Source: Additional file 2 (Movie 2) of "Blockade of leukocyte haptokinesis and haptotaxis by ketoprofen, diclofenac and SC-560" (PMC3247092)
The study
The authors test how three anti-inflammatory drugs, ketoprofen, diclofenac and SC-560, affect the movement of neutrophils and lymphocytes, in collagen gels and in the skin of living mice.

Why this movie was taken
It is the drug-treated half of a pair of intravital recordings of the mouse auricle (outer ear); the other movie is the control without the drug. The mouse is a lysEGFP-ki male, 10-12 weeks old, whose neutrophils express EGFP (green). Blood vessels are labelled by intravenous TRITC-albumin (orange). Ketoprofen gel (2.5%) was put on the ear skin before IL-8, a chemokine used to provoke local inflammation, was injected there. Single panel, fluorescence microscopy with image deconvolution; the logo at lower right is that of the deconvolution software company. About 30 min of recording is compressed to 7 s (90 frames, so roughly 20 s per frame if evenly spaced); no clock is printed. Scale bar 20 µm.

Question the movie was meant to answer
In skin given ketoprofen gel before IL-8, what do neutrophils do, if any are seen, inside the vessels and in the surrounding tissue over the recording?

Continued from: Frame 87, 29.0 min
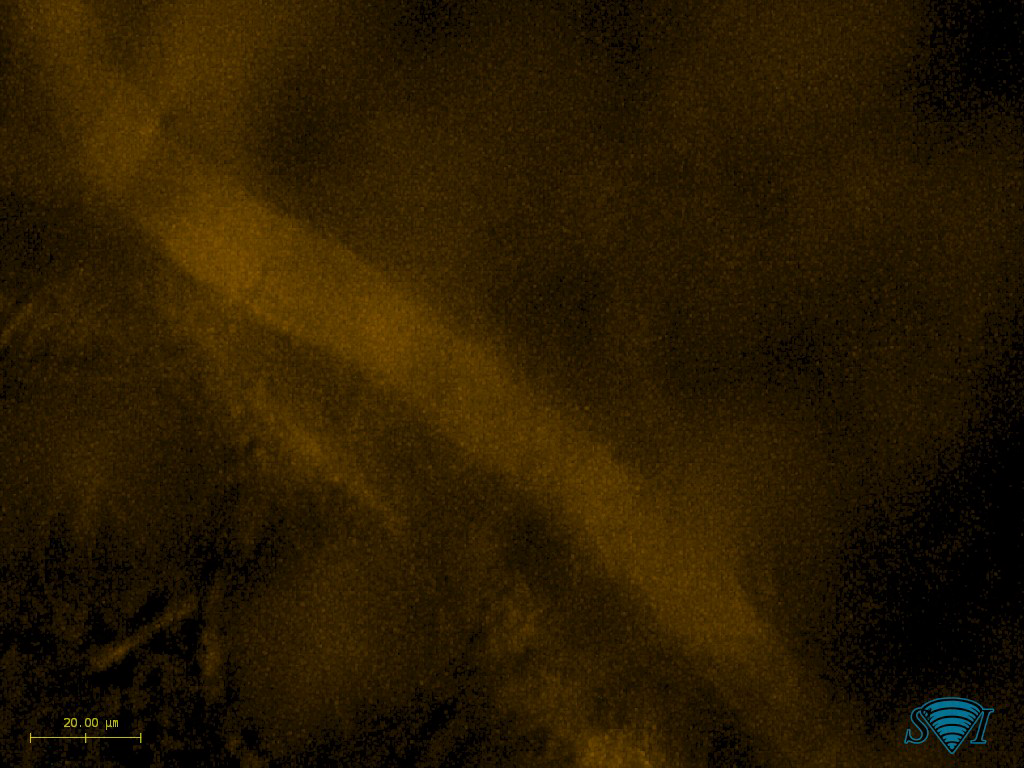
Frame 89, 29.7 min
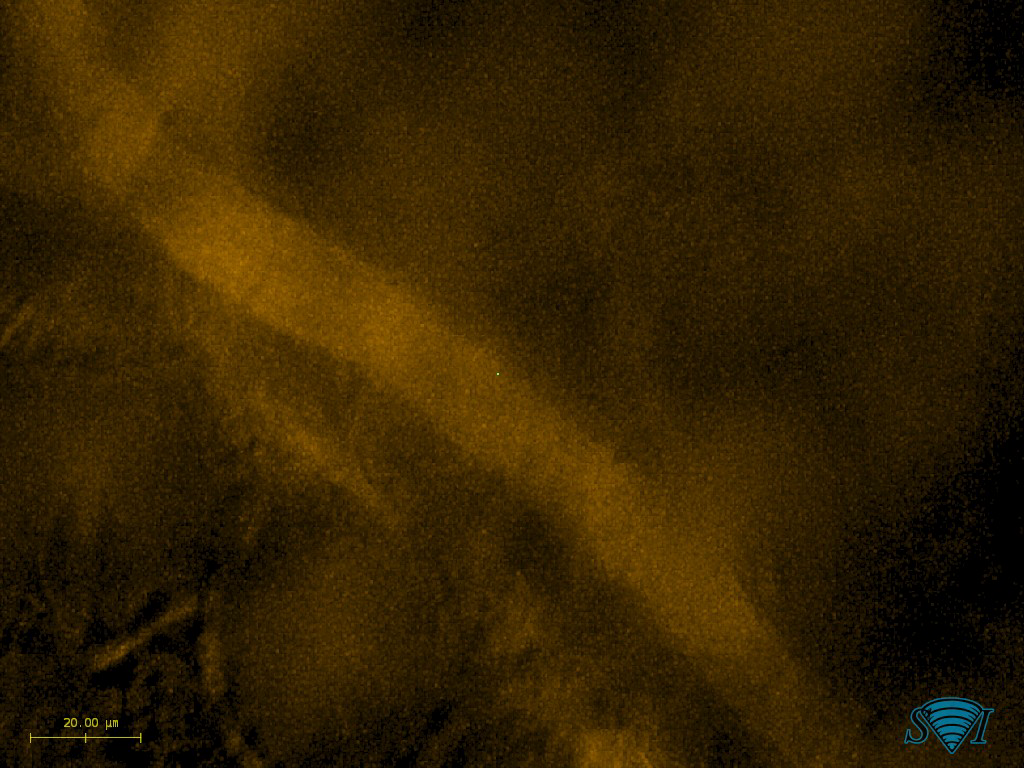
No neutrophil is visibly rolling, arrested or in the dermis at 29.7 min, so the recording nears its end without demonstrated recruitment. The cluster seen at the venule wall at 28.7 min has not returned, although TRITC-albumin is bright again. A brief contact would fit, but the weak tissue sources are also still undetectable, so a dim attached cell cannot be excluded. The fixed detector speck is back; it has appeared and vanished independently of the cells, so it does not settle the matter.

TRITC-albumin brightens in plasma and dermis together, and the venule keeps its calibre and edges, so neither leakage nor dilation is shown.

Over about 30 minutes, the neutrophil candidates showed briefly at the junction, in the joining branch, along the venule wall and at scattered dermal sites, with no visible crossing or migration path. Recruitment could have been limited at delivery, rolling, firm adhesion or a later step, or the IL-8 response could have been slow; intermittent detection could also hide cells. The control must decide whether ketoprofen is responsible.

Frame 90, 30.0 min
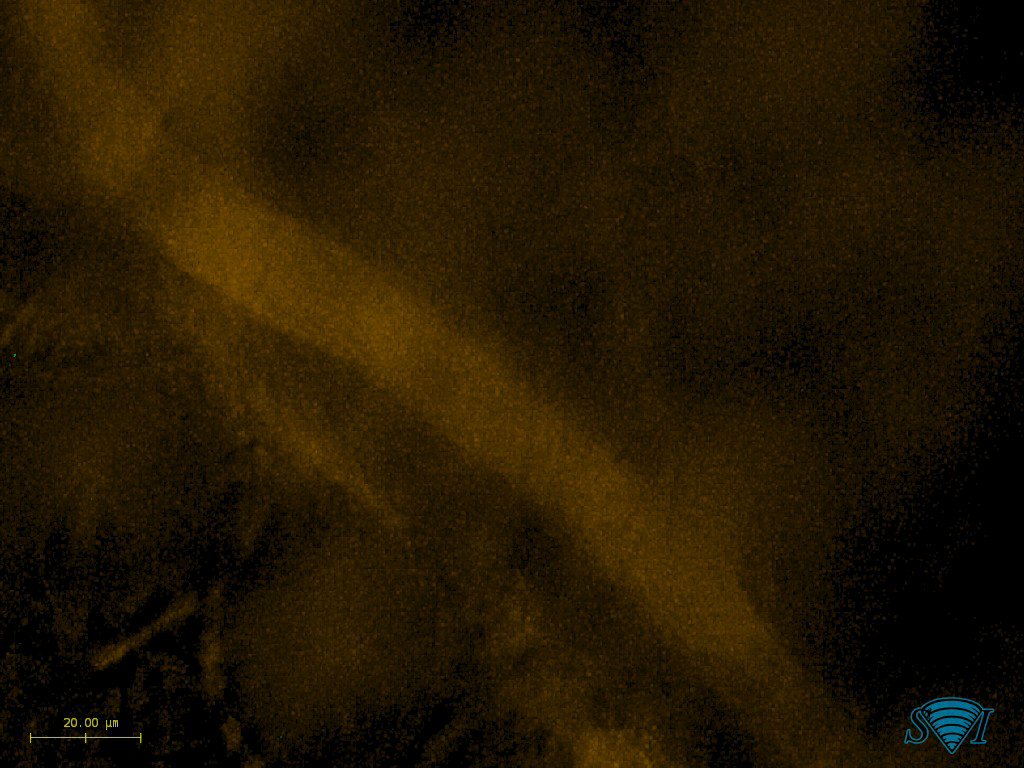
No neutrophil is visibly rolling, arrested or in the dermis at 30.0 min, and no recruitment step advanced over these last 20 seconds or so. TRITC-albumin dims in plasma and dermis together while the venule keeps its calibre and edges, so neither leakage nor constriction is shown. The fixed speck disappears again, but it has also been lost when albumin was bright and EGFP-positive cells were visible, so it does not measure detection here. The weak tissue sources remain undetectable, which makes this frame weak evidence against a dim neutrophil, though a bright, in-focus one at the wall should probably still show.

The venule therefore ends the recording with its plasma column intact and without a visible neutrophil. Lasting adhesion and transmigration remain undemonstrated, which fits suppressed recruitment under the drug, but only the control can test that.

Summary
In inflamed skin, neutrophils generally leave blood through venules: selectins slow them, chemokines activate integrins, and they arrest, crawl and cross into the dermis. Here a vessel about 18 µm wide, probably a venule, stayed filled with TRITC-albumin plasma for 30 min. Its calibre held. Albumin fluctuated in plasma and dermis together, and the plasma-to-dermis ratio rose from about 1.6 to 2.0 over the first 10 min and then held, so leakage was not evident, although focal drift may contribute.

No neutrophil was visible at the start. Compact EGFP bodies then showed in the joining branch (7.8, 8.8, 11.5 and 14.8 min), at the junction (14.5, 18.2 and 18.9 min) and at the venule wall (21.6 and 28.7 min). The branch cell at 7.8 and 8.8 min may have been held for about a minute; none was shown to stay longer or to cross. Compact dermal clusters also appeared, including 6.1, 7.1, 11.1, 14.5, 14.8, 18.9 and 25.6 min, some at repeated tissue sites and none with a traceable path. Weak dermal specks came and went together at fixed sites. EGFP was undetectable across the field in many images, so a signal's loss often does not show that a cell left.

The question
In skin given ketoprofen before IL-8, a few neutrophil-like cells were seen inside vessels or at their walls, mostly in single images, without demonstrated lasting arrest or crawling. In the dermis there were scattered, brief candidates but no demonstrated migration or exit from a vessel. No neutrophil was recognizable at 30.0 min.

The paper's control movie looks entirely different. After IL-8 without the drug, EGFP-positive cells already crowd the venule and its wall in the first frame and become numerous through the dermis by the end. EGFP, including haze, covers about a quarter of that field at the start and most of it later, against less than 1% here at any time. The contrast supports much weaker recruitment with ketoprofen, with the shortage already apparent at adhesion or before it. It remains one recording each, of different vessels and perhaps with different timing or detection settings. Fast-rolling cells could also be missed, because about a quarter of the frames repeat the previous image and separate images are about 26 s apart. Attribution to the drug needs replicates.

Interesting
1. EGFP bodies recurred at the junction and joining branch (7.8, 8.8, 11.5, 14.8, 18.2 and 18.9 min). Disturbed flow or local adhesion molecules could slow successive neutrophils there, or one held cell could be detected intermittently. Confidence is low. Faster z-stacks with labelled P-selectin and ICAM-1, plus selectin blockade, would separate these.

2. Weak EGFP sources moved only with the slow sideways drift of the tissue, about 6 µm in all, while the detector speck stayed fixed in the image. They therefore probably belong to the tissue: resident macrophages, which can express lysEGFP, or autofluorescence. I am fairly confident that most are not migrating neutrophils, but unsure of their identity. Some denser clusters also returned to one site (11.1 and 14.5 min; 14.8 and 25.6 min). Ly6G and F4/80 labelling, with EGFP-negative littermates, would test this.

3. A capillary beside the venule was distinct until about 7 min, fainter by 9.1 min and indistinct by 15.8 min, remaining so at 24.6 and 30.0 min. Reduced perfusion is possible, since prostaglandins can support dilation, but focal drift is likelier because the tissue also shifted sideways, mostly in the first 10 min. Confidence in a perfusion change is low. Z-stacks with red-cell velocity measurements, with and without ketoprofen, would test it.

